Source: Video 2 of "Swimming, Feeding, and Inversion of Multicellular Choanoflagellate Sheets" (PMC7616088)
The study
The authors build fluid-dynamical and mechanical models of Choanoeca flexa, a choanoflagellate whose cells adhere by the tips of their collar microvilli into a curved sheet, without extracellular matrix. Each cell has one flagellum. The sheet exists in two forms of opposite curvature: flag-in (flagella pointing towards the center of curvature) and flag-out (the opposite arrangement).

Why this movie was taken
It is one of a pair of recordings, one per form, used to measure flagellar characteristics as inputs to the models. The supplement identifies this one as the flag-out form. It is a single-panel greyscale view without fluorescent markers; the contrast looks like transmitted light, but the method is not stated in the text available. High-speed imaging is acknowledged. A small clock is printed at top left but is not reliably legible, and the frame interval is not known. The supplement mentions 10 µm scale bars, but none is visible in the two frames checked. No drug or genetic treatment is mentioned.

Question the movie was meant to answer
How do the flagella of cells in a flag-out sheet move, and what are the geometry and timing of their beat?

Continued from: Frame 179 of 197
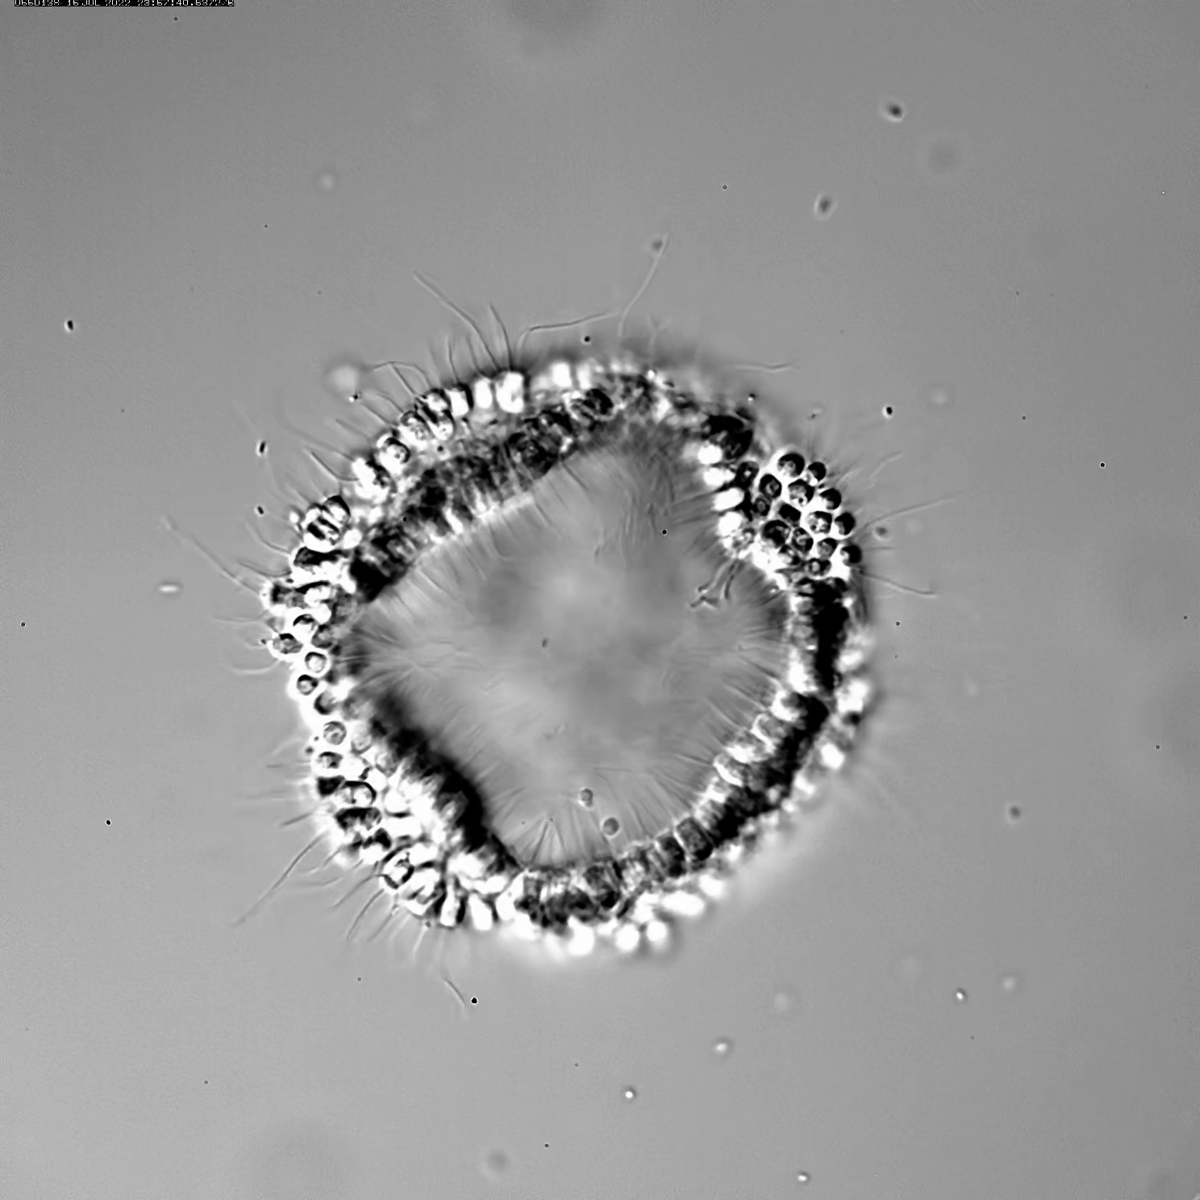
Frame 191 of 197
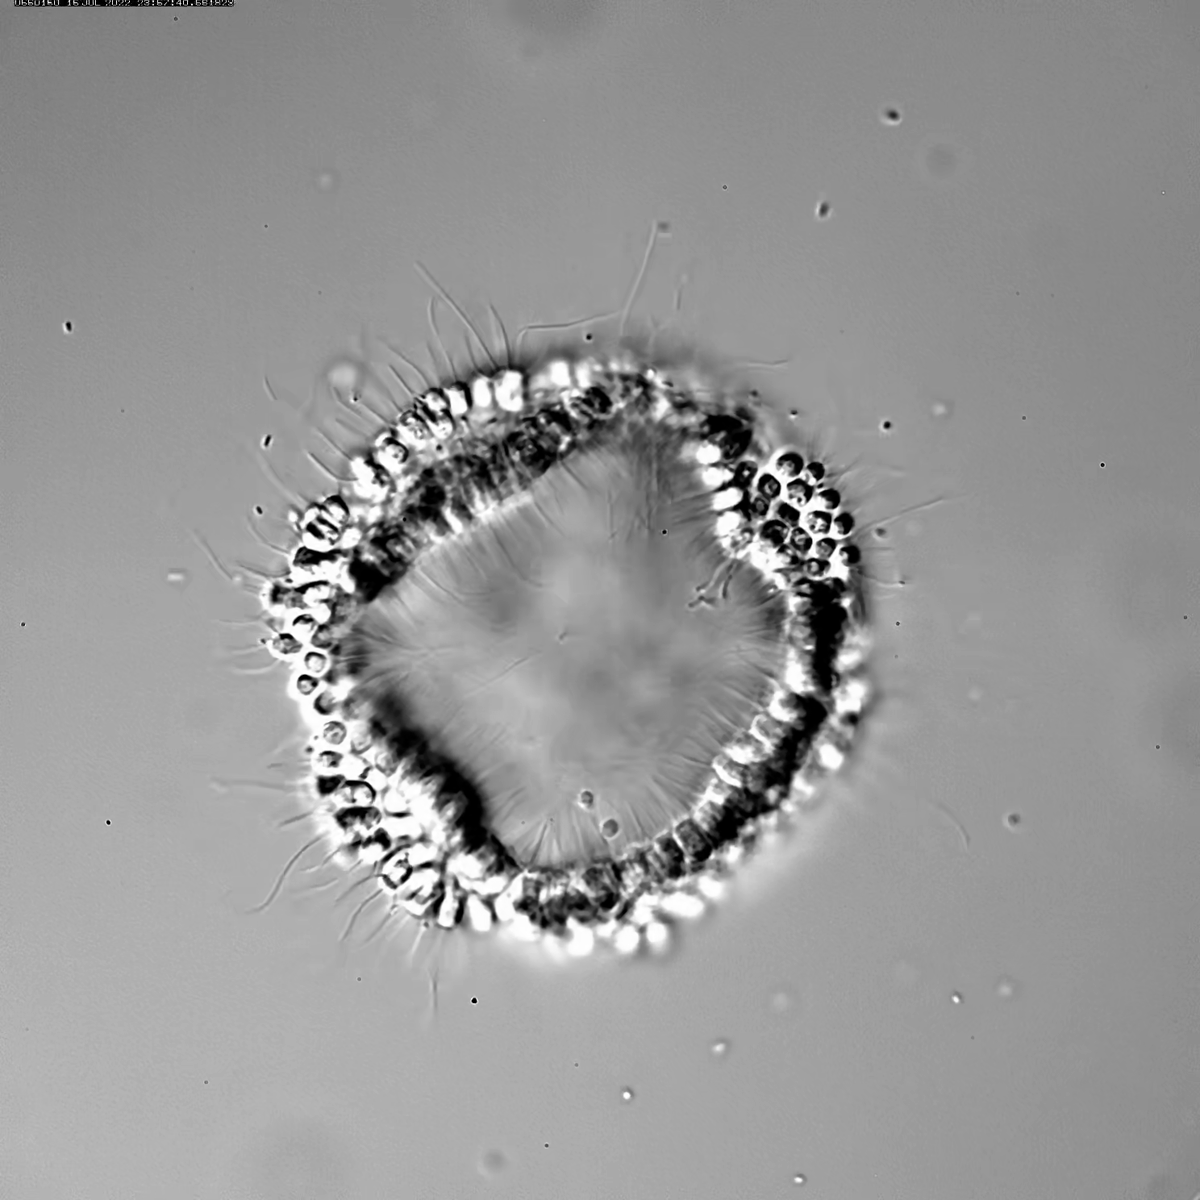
The outer flagella continue their unsynchronised beats over about 24 ms by the clock. On the upper rim, the slanting flagellum becomes more upright while the one leaning along the rim barely moves, again consistent with a slow or paused beat. On the flank opposite the patch, a long flagellum shortens in view and, lower down, a straight one bends. Far out from the flank below the patch, a curved distal length appears without its base, supporting out-of-plane waves.

A particle beside the straightening flagellum's tip moves outward with it, as local expulsion or attachment would produce. The rod-shaped particle still approaches, and those above the patch move inward, while particles far below mainly creep sideways, keeping pumping local.

In the cavity, long inward filaments come into view. The tiny body fades and reappears less than a cell width away, tilted differently, so movement in depth remains likely. Curvature, cell contacts and the collar-side particles hold.

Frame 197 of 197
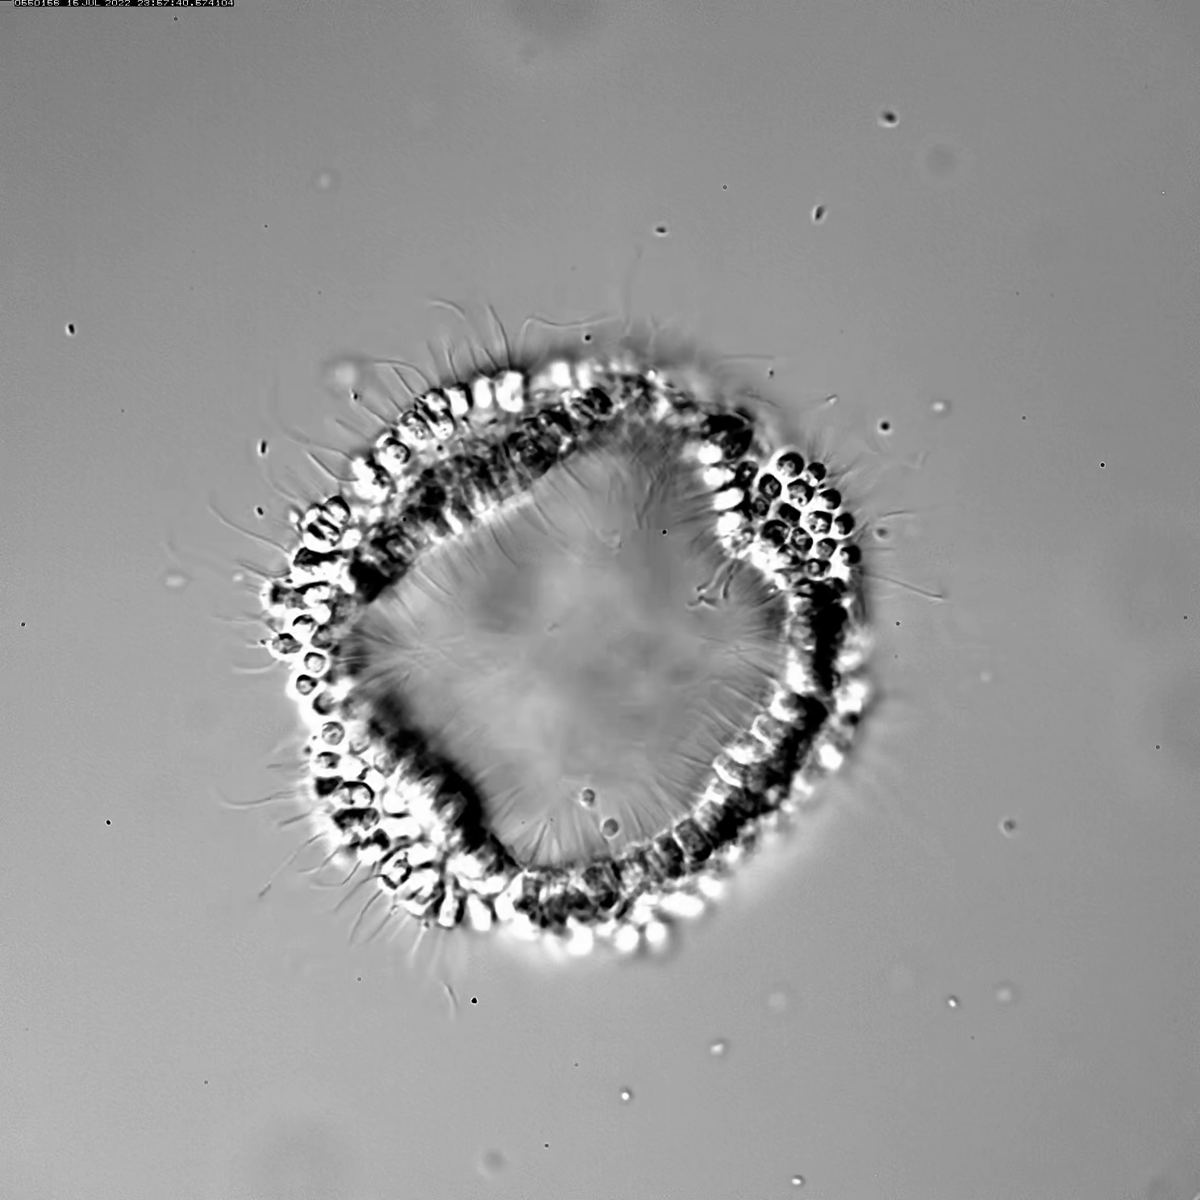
The flagella stay out of step to the end of the recording, over about 12 ms by the clock, and the collar-linked sheet still shows no inversion. On the upper rim, one long flagellum bends over near its tip, while the tall straight one fades to a faint trace, probably by leaving focus. The slow one starts another cycle: a sharp bend forms near its base and the outer length dips behind it, the same shape that preceded its earlier rise about 170 ms before. Its rests are therefore pauses in a repeated beat. Of two flagella beside the patch, one shortens in view as another extends almost straight, and below the colony a straight length becomes curved.

The particle at the tall flagellum's tip stays behind as that flagellum fades, so my suggestion of attachment is now unlikely. Particles above the patch and opposite it edge inward, while those far below mostly slip sideways, again fitting local pumping.

In the cavity, the long filaments opposite the patch recede, a small curved structure appears toward the upper wall, perhaps a flagellar tip entering focus, and the tiny body shifts slightly and dims. The two collar-side particles remain, but no uptake was seen.

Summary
*Choanoeca flexa* cells hold together by their collar microvilli while each cell drives its own flagellum, so the sheet is a stable scaffold carrying many independent pumps. The printed clock gives about 0.40 s in all, roughly 2 ms per frame.

Throughout, outer flagella bent, straightened and passed through focus, with neighbours at different phases and rates. One upper-rim flagellum hooked over about every 30 ms, near 33 Hz, for the whole recording. Its neighbour was far slower: it leaned over by about 0.07 s, lay along the rim almost still for some 0.15 s, rose at about 0.23 s as a bend left its base, stood outward, leaned over again by 0.30 s and began a second rise at the end.

Most drifting particles (20 of 24 tracked) circled the colony in one sense, up the flank opposite the end-on patch, over the upper rim and down past the patch; 14 also moved inward and 6 outward. Those below mainly crept inward. Inside the cavity, fine filaments moved beyond a steady collar fringe. Curvature and cell neighbours held, and the colony neither travelled nor turned; it was probably held in place. No inversion or prey uptake was seen.

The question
The movie answers this in large part. The flagella are long, single and mostly outward-pointing. They bend along their length, with hooks and sharp bends (frames 35, 97 and 154), and leave the focal plane (90, 97 and 126), so the beat is probably three-dimensional. Followed frame by frame, ten outer flagella beat at about 22 to 53 Hz, averaging 37 Hz, compatible with the 43 ± 8 Hz the study's supplement reports for this form. In most of them the outer part lagged the inner part, so the wave runs from base to tip. Different rates rule out a sheet-wide locked phase, as reported for *S. rosetta* colonies, where flagella beat independently (PMC7616083).

Intervals longer than about 20 ms usually span more than one beat, so differences between distant frames are not single strokes. Lengths and amplitudes in absolute units need a scale, which I did not see.

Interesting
Some flagella pause. The slow rim flagellum rested in a stiff, low posture for about 0.15 s, then cycled again, with the two rises about 0.17 s apart, several times longer than its neighbours' beats. This could be intermittent beating, obstruction or a damaged axoneme. Confidence is high that it pauses, low on the cause. Longer recordings would show whether pauses are regular.

Water circles the colony as well as approaching it. A restrained colony whose flagella lean to one side would stir water this way, though chamber flow or swimming bacteria could contribute. Confidence is moderate. Freed colonies should rotate the opposite way if the flagella cause it.

Filaments project both outward and into the cavity, where some move beyond a collar-like fringe. Since each cell has one flagellum beside its collar, the sheet may be folded, or regions may differ in orientation. Confidence is high that both sets exist, low on the cause. Focal stacks with membrane, actin and tubulin labels would resolve polarity.

A tiny cavity body swings to and fro about 20 times a second by up to a cell width, while drifting about three cell widths toward the centre and the upper wall. That rhythm fits a body pushed or carried by a beating inward flagellum better than steady flow; a swimming bacterium remains possible. Two rounded particles stay at the collars, perhaps retained prey. Confidence is low. Inert beads, fluorescent bacteria and three-dimensional tracking would separate flow, swimming and capture.

